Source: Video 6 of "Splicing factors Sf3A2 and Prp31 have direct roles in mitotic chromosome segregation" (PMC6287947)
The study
The authors deplete or block these two proteins in Drosophila and human cells and test whether any effect on mitosis is direct or comes through mRNA splicing.

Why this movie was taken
To block Prp31 acutely. A living syncytial Drosophila embryo (cycle 10–11) expressing histone-RFP (chromosomes) and α-tubulin-GFP (microtubules) was injected with affinity-purified anti-Prp31 antibody. Imaging begins before nuclear envelope breakdown, normally no more than 30 s after injection. Companion movies show a control and an anti-Sf3A2 injection. Spinning-disk microscopy, maximum projections of five slices, at 22°C. Three panels, unlabelled; from the colours: left, merge (histone red, tubulin green); middle, histone in grey; right, tubulin in grey. Scale bar 10 µm. No clock is visible; the text implies about 4 s per time point, but many file frames are repeats. The methods number the videos slightly differently; the caption is followed here.

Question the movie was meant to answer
After anti-Prp31 injection, how do the chromosomes and microtubules behave during mitosis, and when?

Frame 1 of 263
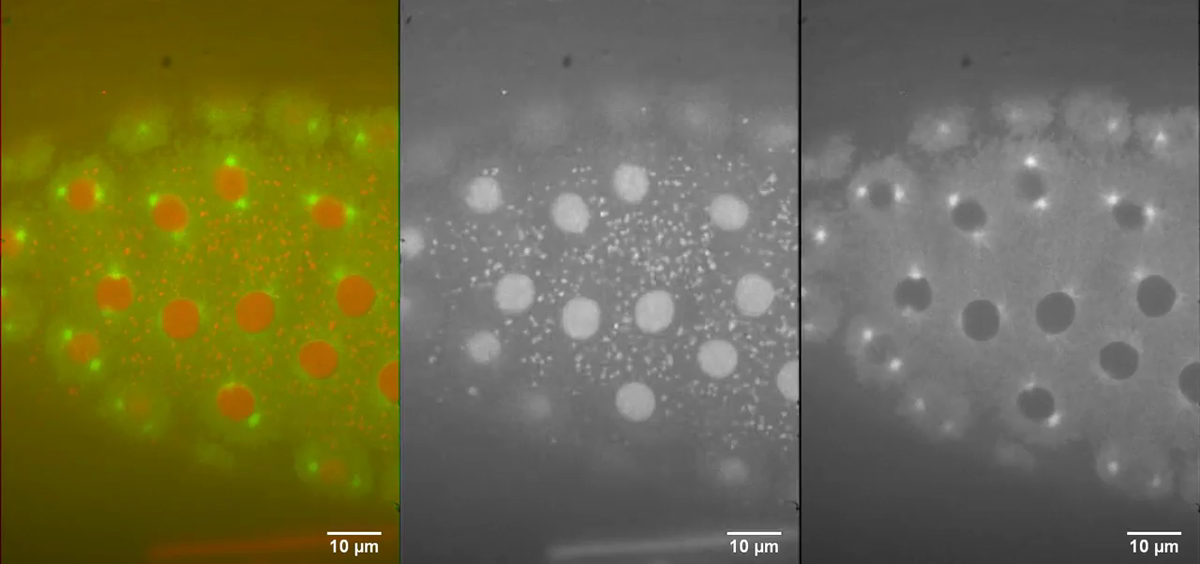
The embryo is a syncytium: its nuclei share one cytoplasm and divide nearly synchronously every ten minutes or so, running largely on maternal mRNA and protein with little transcription. Normally each nucleus enters mitosis with two centrosomes at opposite sides. When the envelope becomes permeable, tubulin enters, microtubules capture the kinetochores, the chromosomes align, and the sisters separate. Prp31 is a spliceosomal protein and mostly nuclear in interphase. Injected antibody can spread through the common cytoplasm and probably meets much of its target only once the envelope opens. A defect within minutes would be hard to blame on failed splicing and would point to a direct mitotic role.

The nuclei are now in late interphase or early prophase. Their envelopes are still closed, since α-tubulin-GFP is excluded from round, sharp-edged nuclei. Histone-RFP fills them almost evenly, so condensation is not yet obvious. Centrosomes have already duplicated and separated, and in many nuclei two asters sit on opposite sides. Asters look weaker around the central nuclei, probably because their centrosomes lie outside the imaged slices. The cytoplasmic histone-RFP specks may be lipid droplets, which store histones in early embryos, or autofluorescent yolk. No antibody effect can be judged yet.

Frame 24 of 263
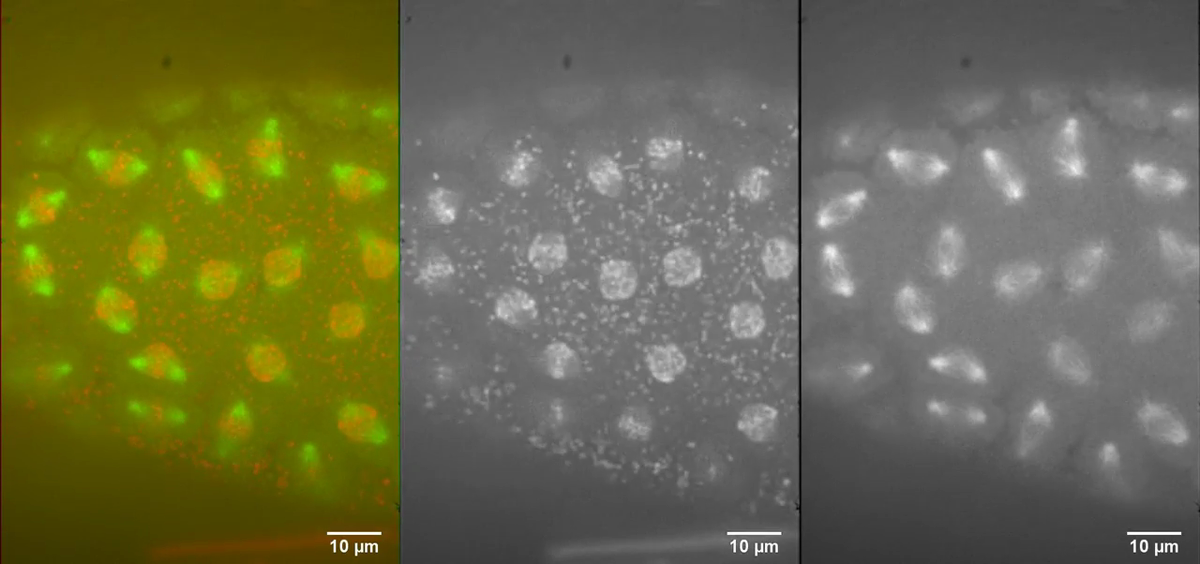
The nuclei have entered mitosis and are now in prometaphase, building bipolar spindles around chromosomes that are not yet aligned. The barrier to tubulin failed between frames 9 and 10, within a single time point of about 4 s, when the dark nuclear areas in the α-tubulin-GFP signal filled in together across the field, a synchrony expected where nuclei share cytoplasmic Cdk1 activity. In other work on these embryos, the envelope opens first near the centrosomes and partly persists around the spindle.

Microtubules then spread inward from the two asters, and by now, about 30 s after tubulin entry, most nuclei have a tapered, two-poled spindle. Histone-RFP changed from even to clumped as the chromosomes condensed, but they still occupy a rounded volume with no clear metaphase plate. Spindles nearer the embryo's edge are brighter and more compact; the central ones may lag slightly or lie at a different depth.

Anti-Prp31 has therefore not blocked envelope opening or initial spindle assembly. Unaligned chromosomes are normal this early, so the next test is whether they congress.

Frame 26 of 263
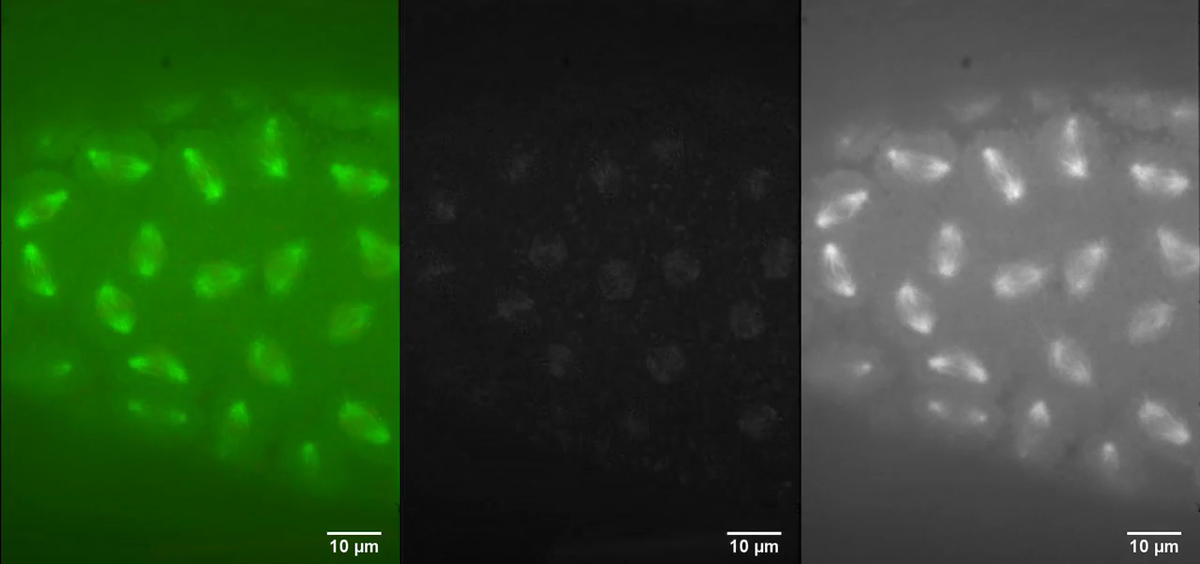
The nuclei are still in prometaphase, and the spindles keep the same positions, axes and two focused poles, as expected over one time point of about 4 s. Their microtubules are becoming denser and more fibrous between the poles, mainly in the paler central spindles, which gain on the cytoplasm around them while the bright spindles near the edge hold steady. The cytoplasmic α-tubulin-GFP does not brighten with them, so continued polymerization and bundling in the later spindles is the likelier cause.

Histone-RFP has not left the chromosomes: nuclei, cytoplasmic specks and background all dim together, to about a fifth, which points to a lapse in excitation or exposure. Histones bound in nucleosomes could not be lost this fast across the whole embryo, and faint chromatin outlines remain in the same places, still broad and without a clear plate.

Congression therefore cannot be judged closely here. The spindles show that anti-Prp31 has not collapsed bipolarity, but not whether kinetochores are properly attached.

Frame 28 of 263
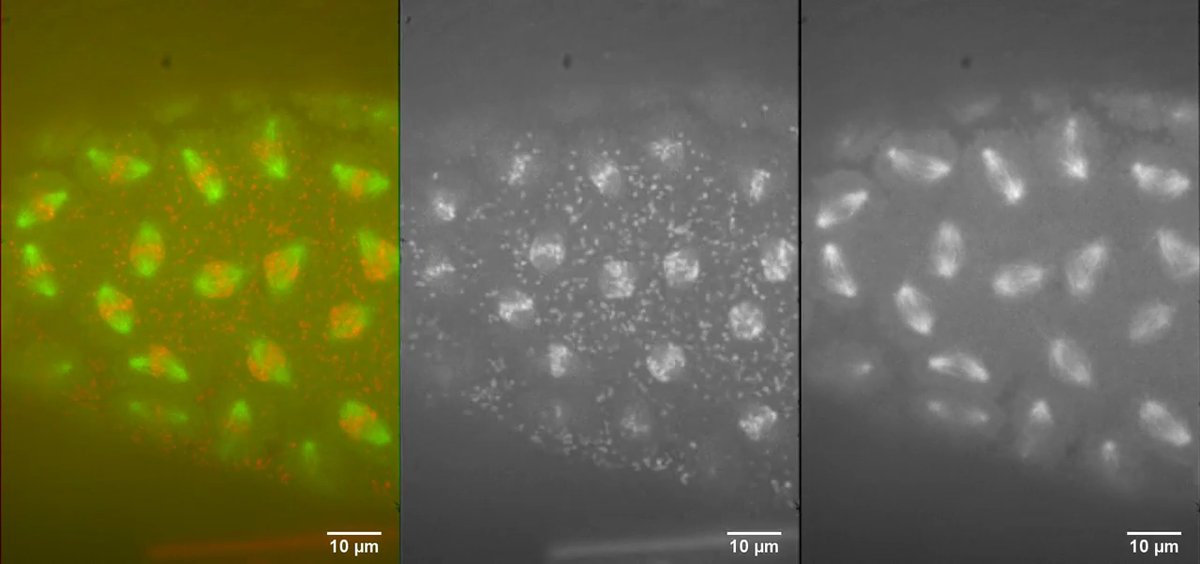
The chromosomes are still in prometaphase but are being gathered toward the spindle equators, with some nuclei ahead of others. Histone-RFP is visible again in the same nuclei and cytoplasmic specks, confirming that its loss was an acquisition lapse. Because the chromosomes could barely be seen then, some of this congression may have happened earlier.

Near the embryo's edge, several chromosome masses form rough bands across the spindle's long axis, as expected if kinetochore microtubules and polar ejection forces are pushing and pulling them inward. Central nuclei still hold broad, clumpy masses, and none has a tight plate. A faint histone-RFP haze fills the rounded space around some bands, probably unincorporated histone held within the partly persistent envelope.

The spindles keep their two poles and axes. The central ones go on gaining α-tubulin-GFP relative to a steady cytoplasm, so they are still adding or bundling microtubules and catching up with those at the edge. Anti-Prp31 has not prevented initial congression, though whether alignment will finish is still open.

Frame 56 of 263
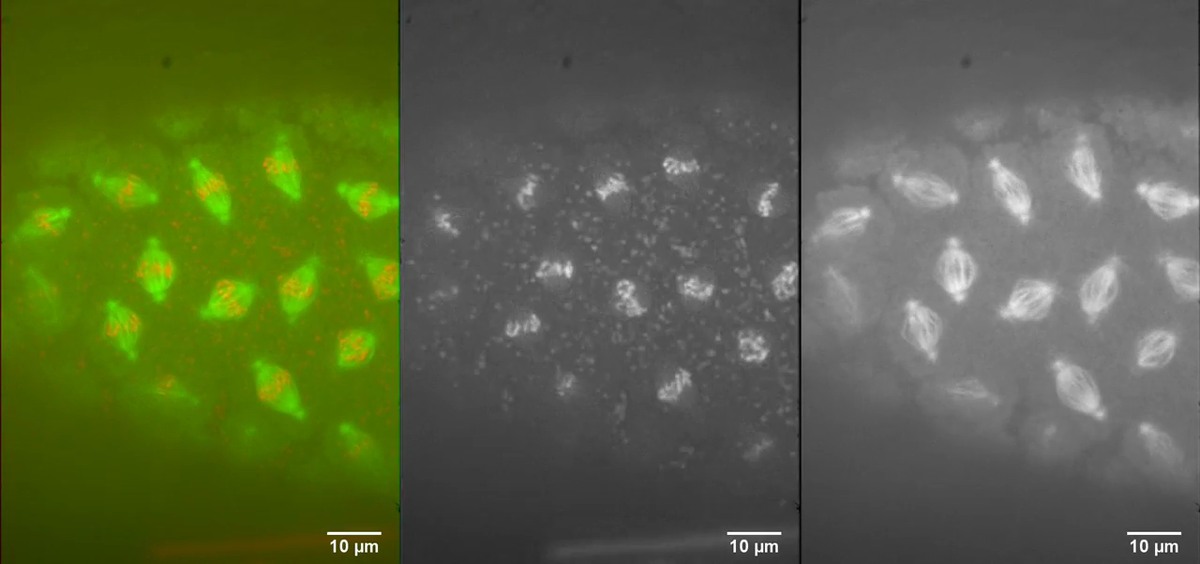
Congression has gathered most chromosomes at the spindle equators, but the bands are irregular and no sister groups have separated. The bands thinned quickly along the spindle axis, becoming by about frames 36–48 as narrow as those of the mock-injected companion embryo, then loosened slightly. One near the centre was a fairly straight bar and is now broader and gapped, while a neighbouring nucleus has separate looped and bar-shaped clumps. The control's metaphase bands are also ragged and loosen a little after first forming, so irregular shape alone does not yet show a defect.

Spindles have stayed bipolar with focused poles, grown somewhat longer and wider, and resolved into separate, bowed bundles of α-tubulin-GFP with darker gaps between them. A focus shift probably sharpens this view. The bundles may be kinetochore or interpolar fibres; tubulin alone cannot distinguish them.

About 90 s have passed since tubulin entered. The control begins anaphase roughly 165 s into a movie that starts just after entry, so these nuclei are not late. Anti-Prp31 has let chromosomes reach the equator; whether their kinetochores are stably attached is not reported.

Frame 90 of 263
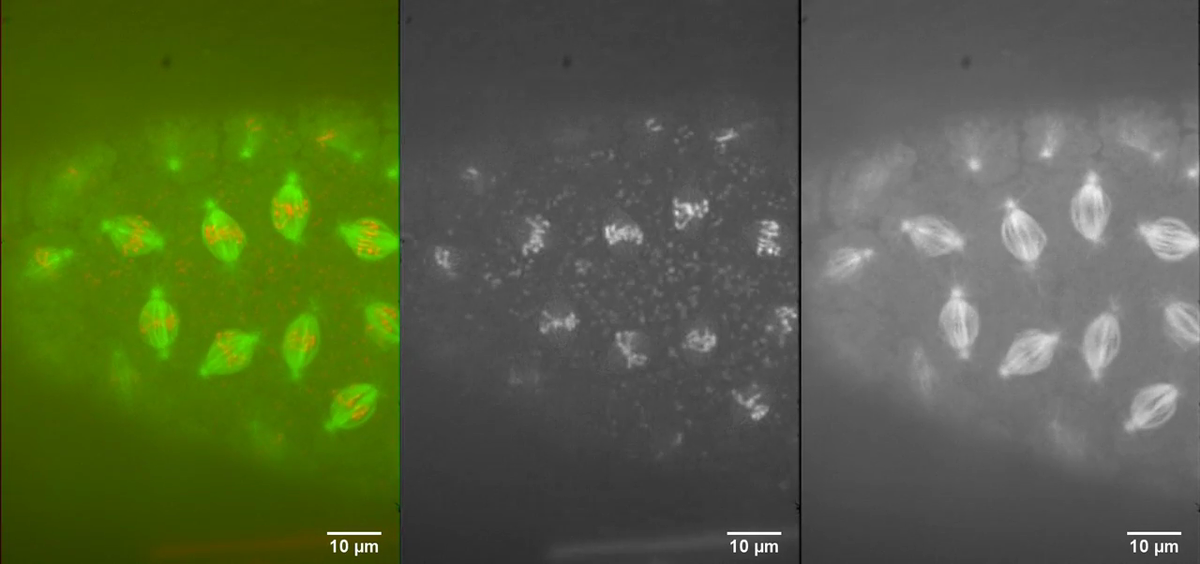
The nuclei remain before anaphase, with bipolar spindles holding their chromosomes near the equators in gapped, uneven bands. In one spindle at the embryo's interior side, histone-RFP marks parallel bars along the spindle axis, as if arms were stretched along the fibres. No nucleus shows two separated sister groups. The bands are no thicker along the axis than those of the mock-injected embryo, so most chromosomes have congressed, although they spread slightly wider across the spindle.

The spindles are being maintained: α-tubulin-GFP still fills thick, bowed bundles meeting at two poles, some with small asters. Because the microtubules do not fade or shorten, there is no general loss of polymer. The continuing rearrangement of chromosomes suggests forces acting on attached chromosomes, but kinetochores are not labelled here.

Spindles vanishing along one flank while asters and chromosomes appear along the other reflect the embryo rolling through the focal plane, not disassembly or new mitoses. About 160 s after tubulin entry, the nuclei are only now reaching the time at which the control starts anaphase, so a delay under anti-Prp31 cannot yet be claimed.

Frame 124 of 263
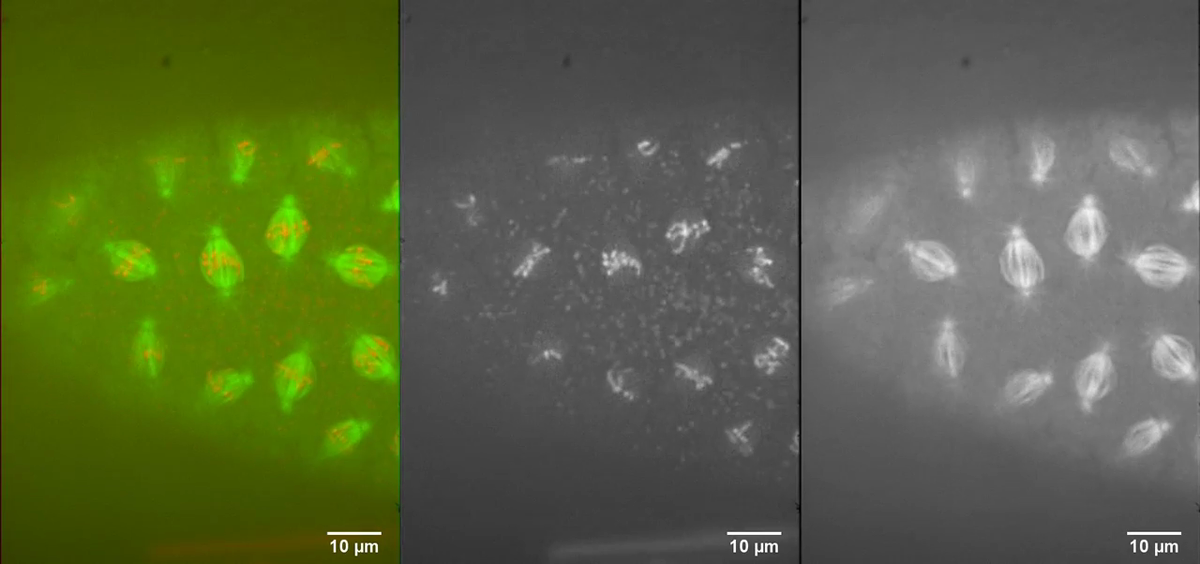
The nuclei are now clearly late: they stay before anaphase while their chromosomes keep shifting within standing spindles. About 228 s have passed since tubulin entered, and by a comparable time the mock-injected embryo has pulled its sister groups apart. In the interior spindle whose histone-RFP bars lay parallel to its axis, the bars lose their order and become irregular clumps without parting into two sister groups. That is more consistent with chromosomes being pulled and reoriented than with the start of anaphase, though some of the change may come from tilt. Other nuclei rearrange into loops, oblique bars or beaded rows, still near their equators and no more scattered along the axis than control chromosomes before anaphase.

The spindles keep two focused poles and thick α-tubulin-GFP bundles, so force generation and polymer maintenance apparently continue. As the embryo keeps rolling, more complete spindles come into view along one flank, and none there has divided, so the delay reaches beyond the nuclei first followed. It would fit an active checkpoint sensing poor attachment, but cyclin B degradation or cohesin cleavage could also be blocked; none of these is reported here.

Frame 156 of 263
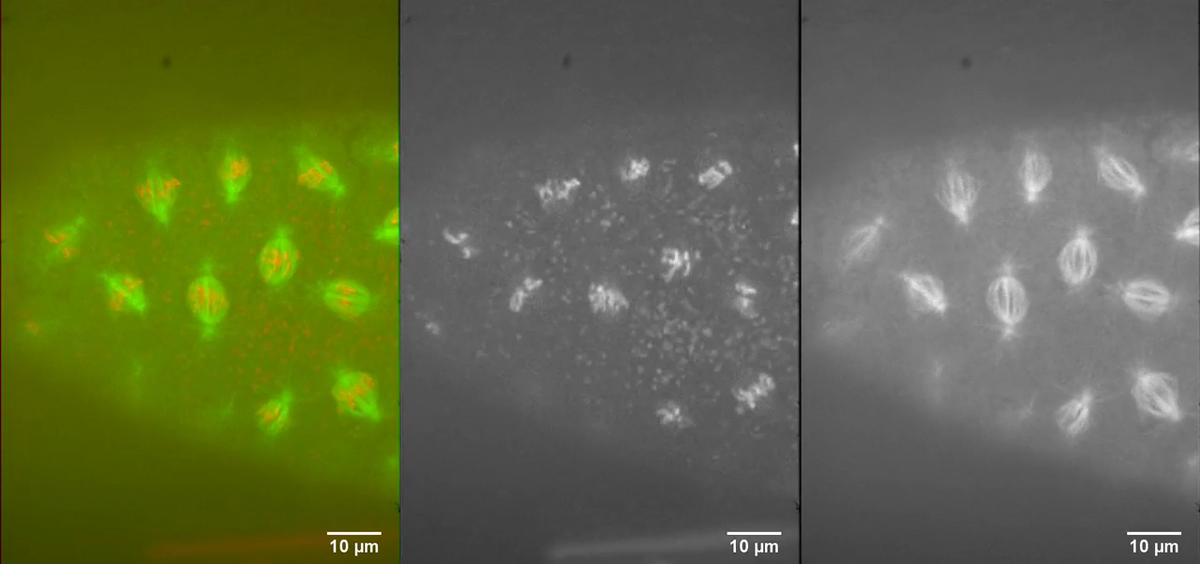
The nuclei still have not divided, and they are spending this time reshuffling chromosomes near their equators. In the central spindle, a curved, beaded row of histone-RFP gradually turns into a comb of short bars along the spindle axis. In the interior spindle whose bars lost their order earlier, the chromatin remains a few clumps with only short axial pieces. Neighbouring nuclei keep gapped or blocky masses, and none parts into two sister groups moving poleward. Chromosomes that keep changing orientation without leaving the equator are probably attached to microtubules that pull on them; whether both sisters are correctly attached cannot be seen.

The spindles hold two poles, thick α-tubulin-GFP bundles and a nearly constant length. Fine astral fibres become easier to see at several poles; this could be early weak evidence of falling Cdk1 activity, or the poles may simply be nearer focus. As the embryo rolls, spindles fade along one flank without first breaking down, while those on the opposite flank come into fuller view, also undivided. At about 290 s after tubulin entry, the delay under anti-Prp31 exceeds 100 s compared with the control's anaphase onset.

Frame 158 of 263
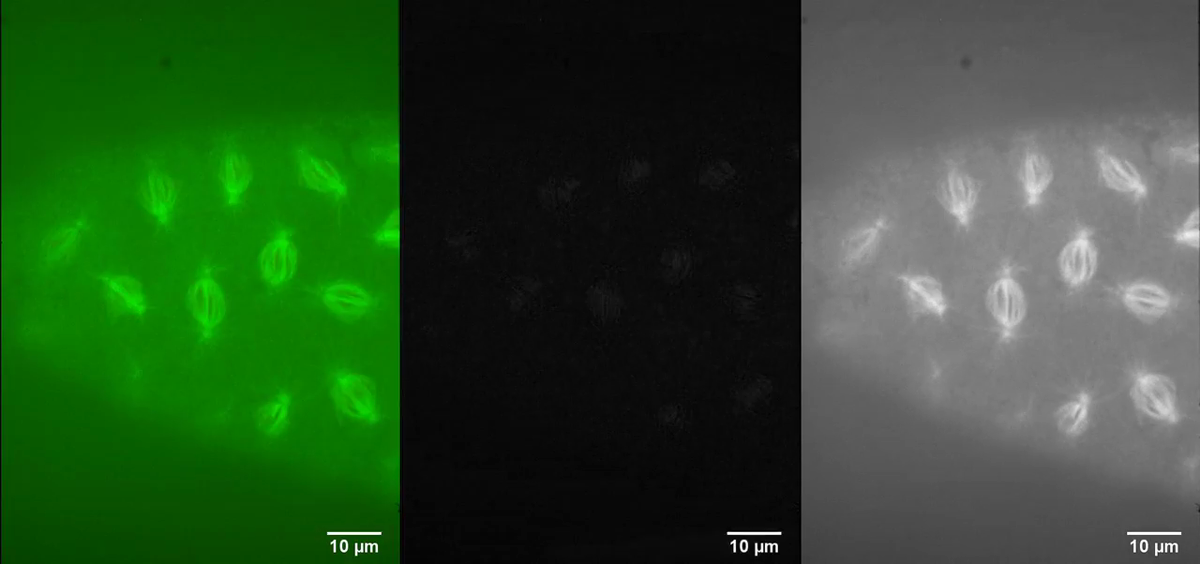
The nuclei have not separated their chromosomes in this short interval, since every spindle keeps its position, axis, two focused poles and bowed α-tubulin-GFP bundles. Fine astral fibres persist at several poles, and no spindle has lengthened or developed the dense, narrowed midzone expected once sister chromosomes move apart. Microtubule polymer is therefore still being maintained.

The chromosomes have not dissolved or shed their histones. Histone-RFP drops in the nuclei, cytoplasmic specks and background together, to roughly a tenth, repeating the earlier acquisition lapse. The faint residue follows the chromosomes rather than the spindle fibres and keeps their positions near the equators, but it is too dim to show whether individual chromosomes have moved.

This moment adds evidence for persistent bipolar spindles under anti-Prp31, but little about alignment or sister separation.

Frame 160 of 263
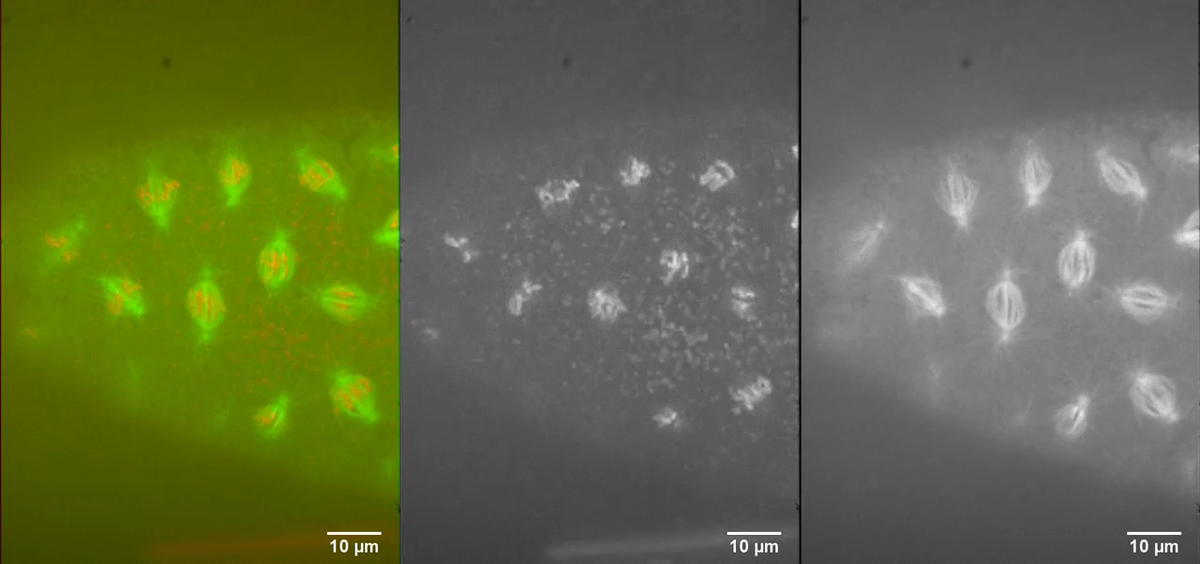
The nuclei may be at the very start of anaphase after their long delay, though no sister groups have parted. Histone-RFP returns in the same nuclei and cytoplasmic specks together, confirming that the chromatin was there throughout and only its detection lapsed. In several nuclei, including the central one and those coming into view on the upper flank, the chromatin now extends slightly farther along the spindle, by roughly 10–25% since before the lapse. In the mock-injected embryo, anaphase also begins with chromosomes spreading along the fibres; a change this small could still be more reshuffling or tilt.

Two nuclei could be mistaken for a completed separation. In one interior spindle the chromosomes form two parallel bars, but these lie along the pole-to-pole axis, side by side rather than one nearer each pole. In another, two clumps are parted across the axis, as in a plate with a gap. Neither arrangement shows sisters at opposite poles.

The spindles hold the same axes, focused poles and bowed α-tubulin-GFP bundles. Chromosomes oriented along these fibres are probably under microtubule force, but whether their kinetochores are correctly attached cannot be seen.

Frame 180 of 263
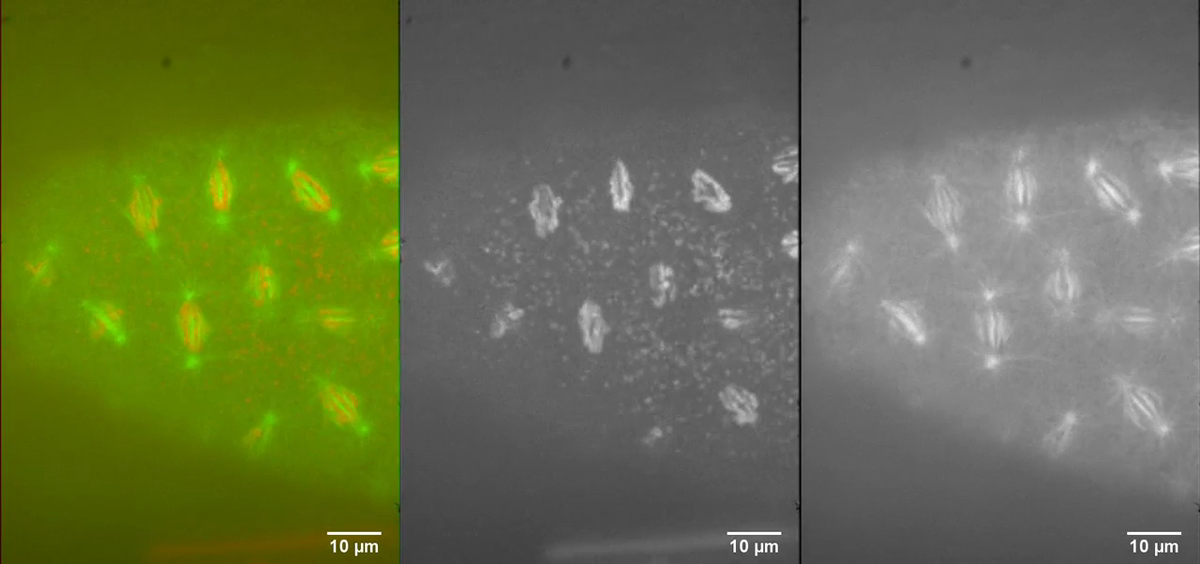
The nuclei are leaving their delay and attempting anaphase, but without cleanly separating their chromosomes. Since about frame 160, histone-RFP masses across most of the field have stretched along the pole-to-pole axis, roughly doubling their spread, and many now form long, ragged loops or paired strands. The mock-injected embryo's chromosomes pass through the same hollow, drawn-out shapes at anaphase onset, but stretch about this far in some 20 s rather than 40 s. Poleward pulling on chromosomes that stay entangled, misattached or incompletely released by cohesin would produce the slower stretch; no nucleus has two discrete sister groups. One interior nucleus stretches little, and others are out of focus, so the response is shared but uneven.

The microtubules are reorganizing too. Many spindles narrow, α-tubulin-GFP fades in several of their bodies, and bright poles send long astral fibres into the cytoplasm. In the central spindle, the centrosomes stand off from the spindle ends, suggesting weakened pole attachment. Together with the stretching, this makes falling Cdk1 activity likely, although the rolling embryo may explain some fading. The block under anti-Prp31 therefore looks like a delay followed by a defective anaphase.

